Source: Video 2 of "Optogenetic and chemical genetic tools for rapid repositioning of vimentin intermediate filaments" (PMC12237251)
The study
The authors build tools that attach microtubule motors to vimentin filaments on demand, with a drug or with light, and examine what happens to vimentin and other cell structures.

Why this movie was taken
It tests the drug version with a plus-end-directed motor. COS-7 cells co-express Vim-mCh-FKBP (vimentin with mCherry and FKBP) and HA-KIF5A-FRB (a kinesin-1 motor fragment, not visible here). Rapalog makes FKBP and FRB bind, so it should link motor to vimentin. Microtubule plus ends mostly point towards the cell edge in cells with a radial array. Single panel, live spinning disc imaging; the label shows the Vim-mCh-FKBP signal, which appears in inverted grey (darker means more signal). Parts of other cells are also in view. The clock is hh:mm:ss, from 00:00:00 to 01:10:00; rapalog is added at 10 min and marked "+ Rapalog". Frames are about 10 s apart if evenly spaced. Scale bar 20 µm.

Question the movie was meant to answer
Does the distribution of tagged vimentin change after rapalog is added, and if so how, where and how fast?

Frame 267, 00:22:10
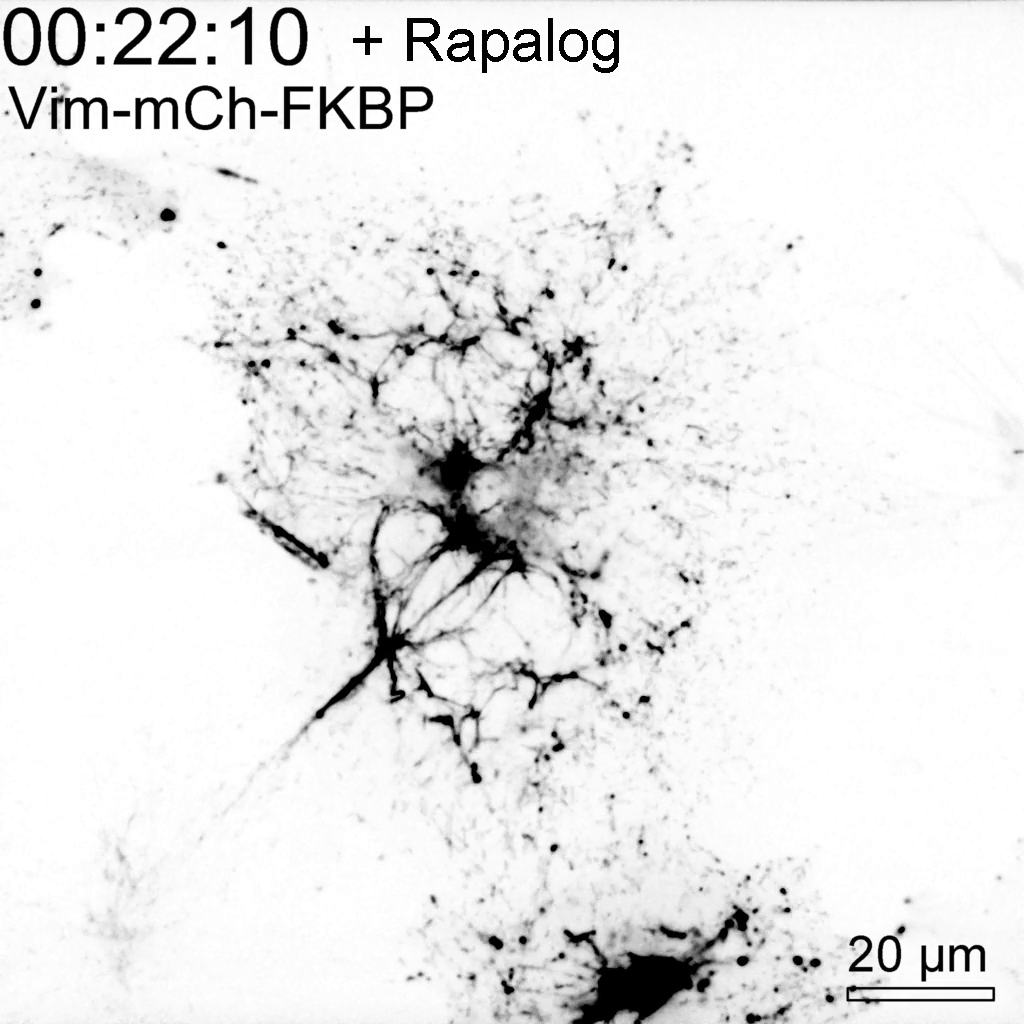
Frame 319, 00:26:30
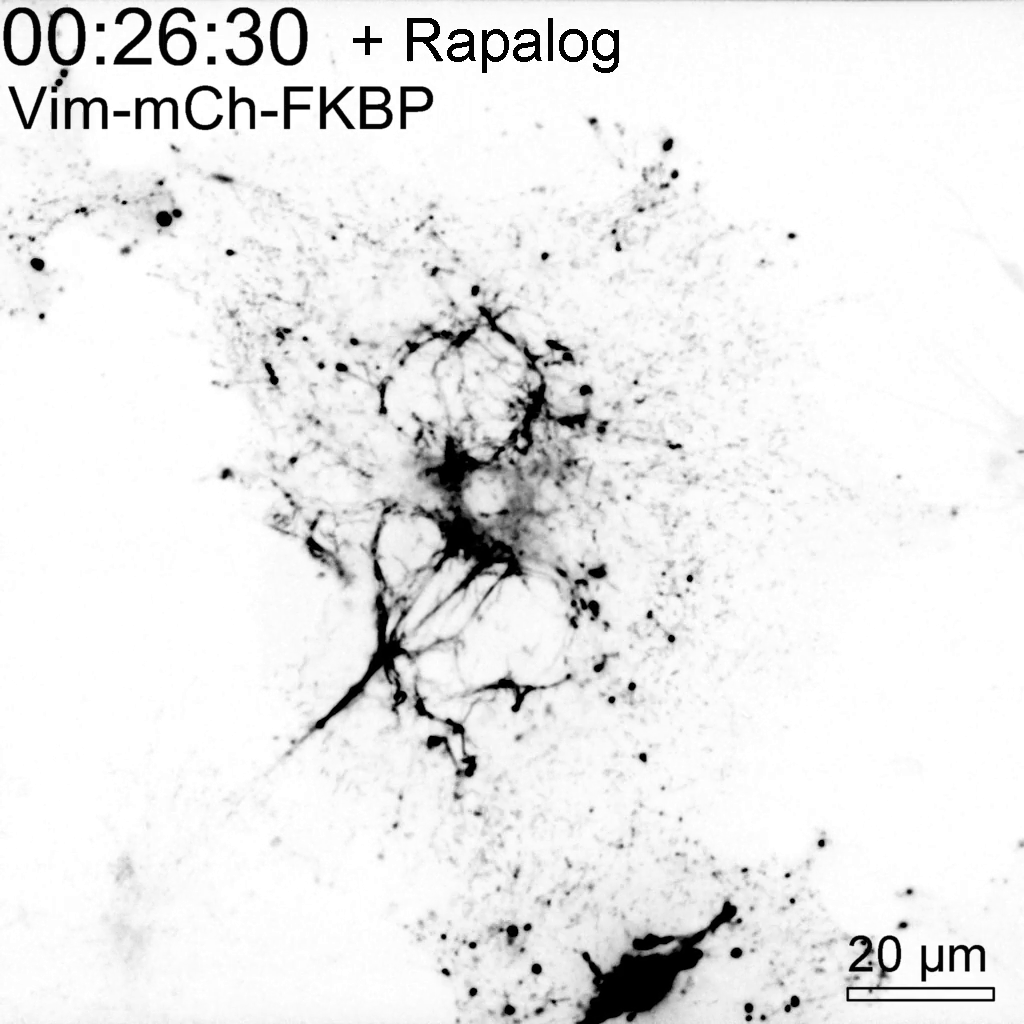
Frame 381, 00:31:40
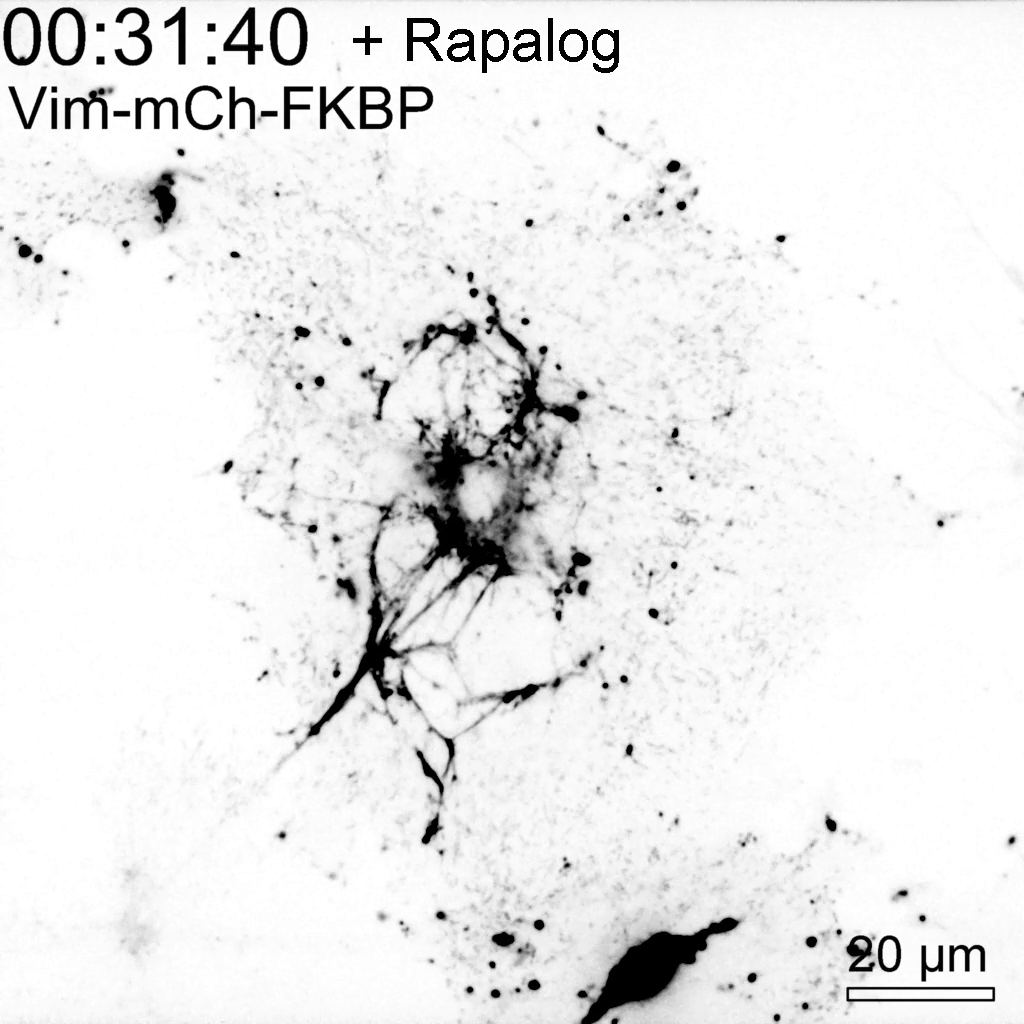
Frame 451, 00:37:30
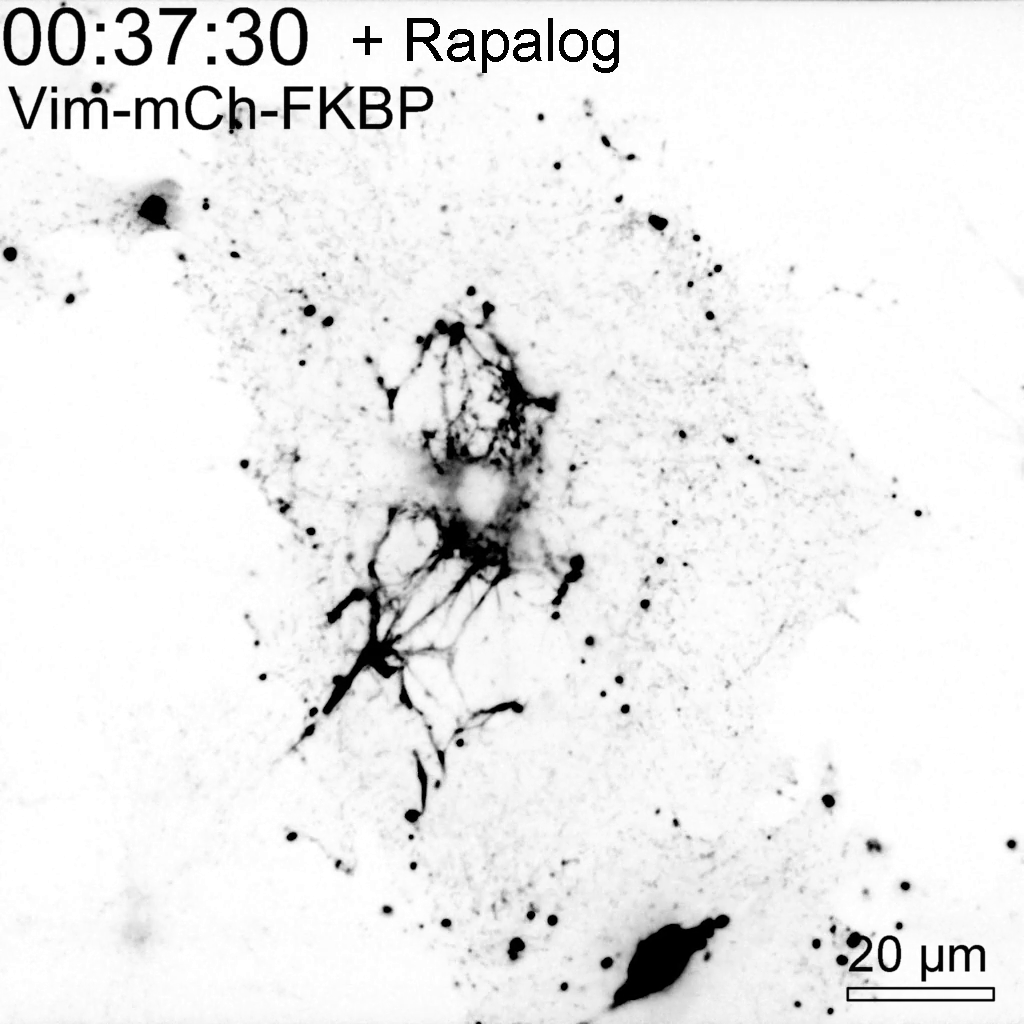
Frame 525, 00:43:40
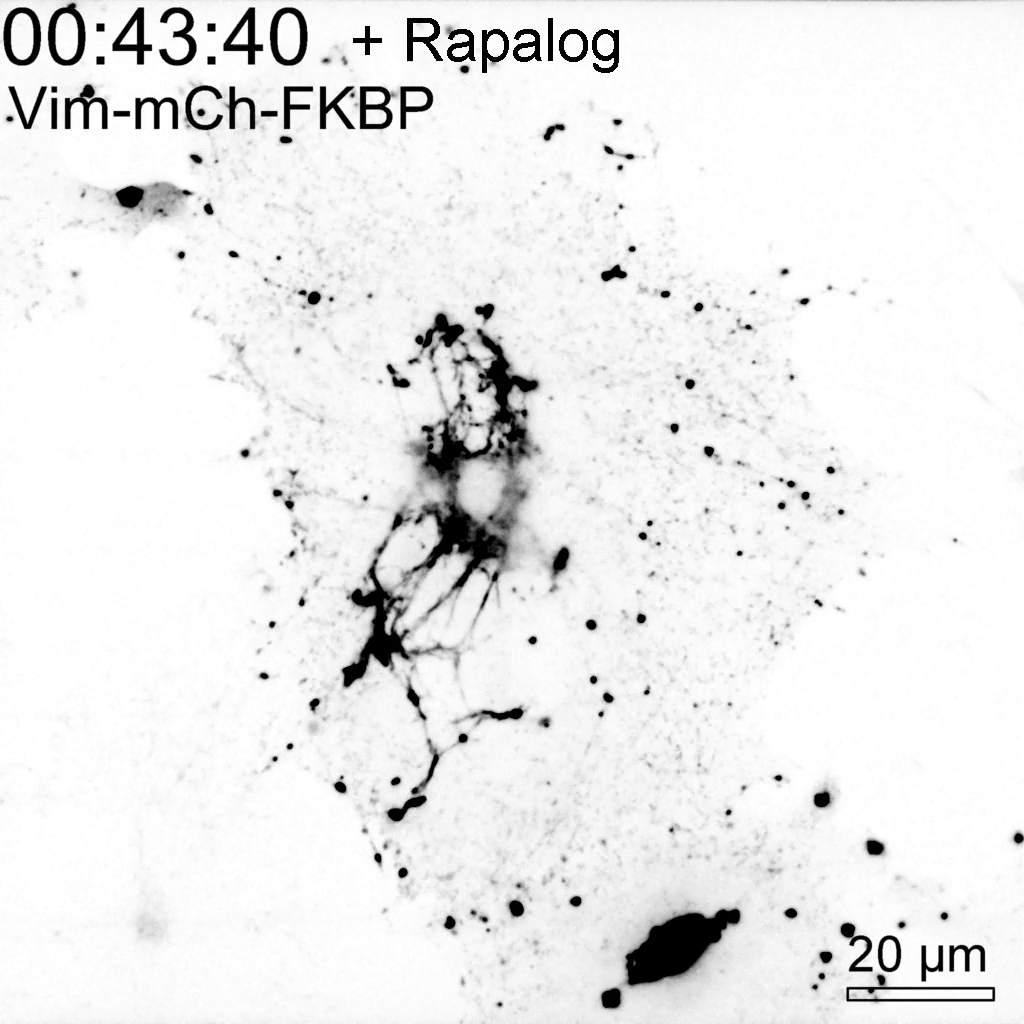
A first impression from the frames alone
A sharply bounded pale oval emerges inside the central haze and stays wrapped by the surviving core. Seen: the haze is nearly uniform before rapalog. A pale area opens in it by about 20-22 min, is roughly round from about 26 to 38 min, and later becomes a taller oval bordered by haze and dense vimentin. Two larger vimentin-poor round areas lie on either side of the core. The oval (about 6 by 9 µm in the summary) seems small for a main COS-7 nucleus. Inference: it could be a Golgi or centrosomal region, a small nucleus or nuclear lobe, or a vacuole. The core may survive because it is held around this body and squeezed between neighbouring nuclei.

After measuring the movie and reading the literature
A clear oval appears inside the vimentin core
In two of two films of cells whose vimentin was pulled by an outward-walking motor, a smooth pale oval opened inside the vimentin left at the cell centre, probably because filaments came off a body that was already there, but nothing in the films shows what that body is.

Vimentin forms a dense cage around the nucleus and cell centre. When an outward-walking kinesin is attached to it, most of the network breaks into clusters but a central core remains. The reader noticed a pale oval opening inside that core. What the oval contains cannot be tested here: there is no DNA, Golgi, centrosome or membrane label and no z-stack.

The oval itself is real. Before rapalog its site shows no stable hole. The signal falls to 0.63 of the haze beside it at 18 min, 0.45 at 20 min and 0.24 at 26 min. Its area grows from 11 to about 33 µm2 by 38 min and stays within 29-37 µm2 while it stretches from 7.0 x 6.0 to 8.1 x 4.6 µm. A fixed threshold shows the same rise but a late drop from about 25 to 19 µm2. The edge is about 1.1 µm wide, and the oval stays brighter than thin cytoplasm and the larger voids, so vimentin probably lies above or below.

A similar opening appears in the other KIF5A movie, making 2 of 2 cells. There an outline with strands across it is visible at 5 min, and the opening grows from about 10 to 72-89 µm2. In the single minus-end movie, central openings appear to shrink and close (by eye). Against a general rule, 4 of 4 other plus-end cells shown in the paper have a cluster without an evident hole.

Strands that disappear and an area that levels off suggest unmasking of a body already there. Large pale discs, probably nuclei, flank the core in Video 2. Position gives only weak help: five pre-rapalog estimates of where filaments converge lie 2.6 to 8.2 µm from the oval, two of them inside its radius, and puncta tracks pointed elsewhere. I put a centrosome/Golgi region at about 40% and a small nucleus or lobe at about 35%; the Video 3 hole could be a nucleus. That the core survives by being held round this body and squeezed by nuclei is untested.

The paper pictures the hole in Fig. 1 L and M, including total-vimentin staining of the same cell, but no passage read mentions it; it attributes the core to a dense cage and track polarity. Vimentin meshworks around Golgi and other bodies are known. What remains new is the time course in two cells. A DNA and Golgi label would settle it.

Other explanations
1. Small nucleus, nuclear lobe or micronucleus wrapped by vimentin, about 0.35. For: smooth convex outline, vimentin is known to cage nuclei; the Video 3 hole (about 11 x 10 µm, 72-89 µm2, no other nucleus resolved) could well be a nucleus. Against in Video 2: 29-37 µm2 versus 97-128 µm2 for the nearest nucleus-like void, and a brighter floor than those voids, though cage haze could explain the floor.
2. Vacuole or other membrane body, about 0.1. For: smooth outline. Against: near the array centre in 2 of 2 cells. No direct test.
3. An empty mesh opening rounded by tension, about 0.12. For: the core is a web with other openings, and area grows after pulling starts. Against: smooth convex shape while neighbouring meshes narrow.
4. Focus, bleaching or display artefact, below 0.05. Against: gradual growth, haze rises while the hole falls, and the hole is present in total-vimentin staining of the same fixed cell.
5. The refutation offered (the oval is simply the single main nucleus) is unlikely in Video 2 given the large pale discs on both sides, but is not excluded by a DNA label. Filaments above or below the plane are likely, given the residual signal.

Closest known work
Nearest opened outside the source: PMC10617613, Golgi embedded in a vimentin meshwork in cultured cells, with a cage proposed; it also cites cages round the nucleus, aggresomes and lipid droplets. Same: perinuclear body in a vimentin cage. Different: no motor pulling and no hole opening over time.
PMC12237251 (opened): source; same cell, hole pictured, not described.
PMC11647624 (opened in part): vimentin collects at concavities of dysmorphic nuclei, partly plectin-dependent; no cleared oval.
PMC6590062 (search abstract only): vimentin knots and rings deforming nuclei.
PMC10505911 (search abstract only): perinuclear vimentin anchors ER.
What is left as new: only the time course of an opening inside the core after plus-end pulling, in 2 cells. Six searches found no report of it.

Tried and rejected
Fast puncta tracks to find the aster centre: 57 usable segments, best centre (380, 430), about 17 µm from the oval, 65% outward from the oval, bootstrap very broad; does not support the oval as the transport centre. Filament convergence after rapalog in Video 2: scatters by up to 27 µm. Grey background of frames 827-841 as a transmitted-light picture of nuclei: no outlines. Segmenting the lower-right void: leaks at late frames. Other nuclei in Video 3: none resolved.

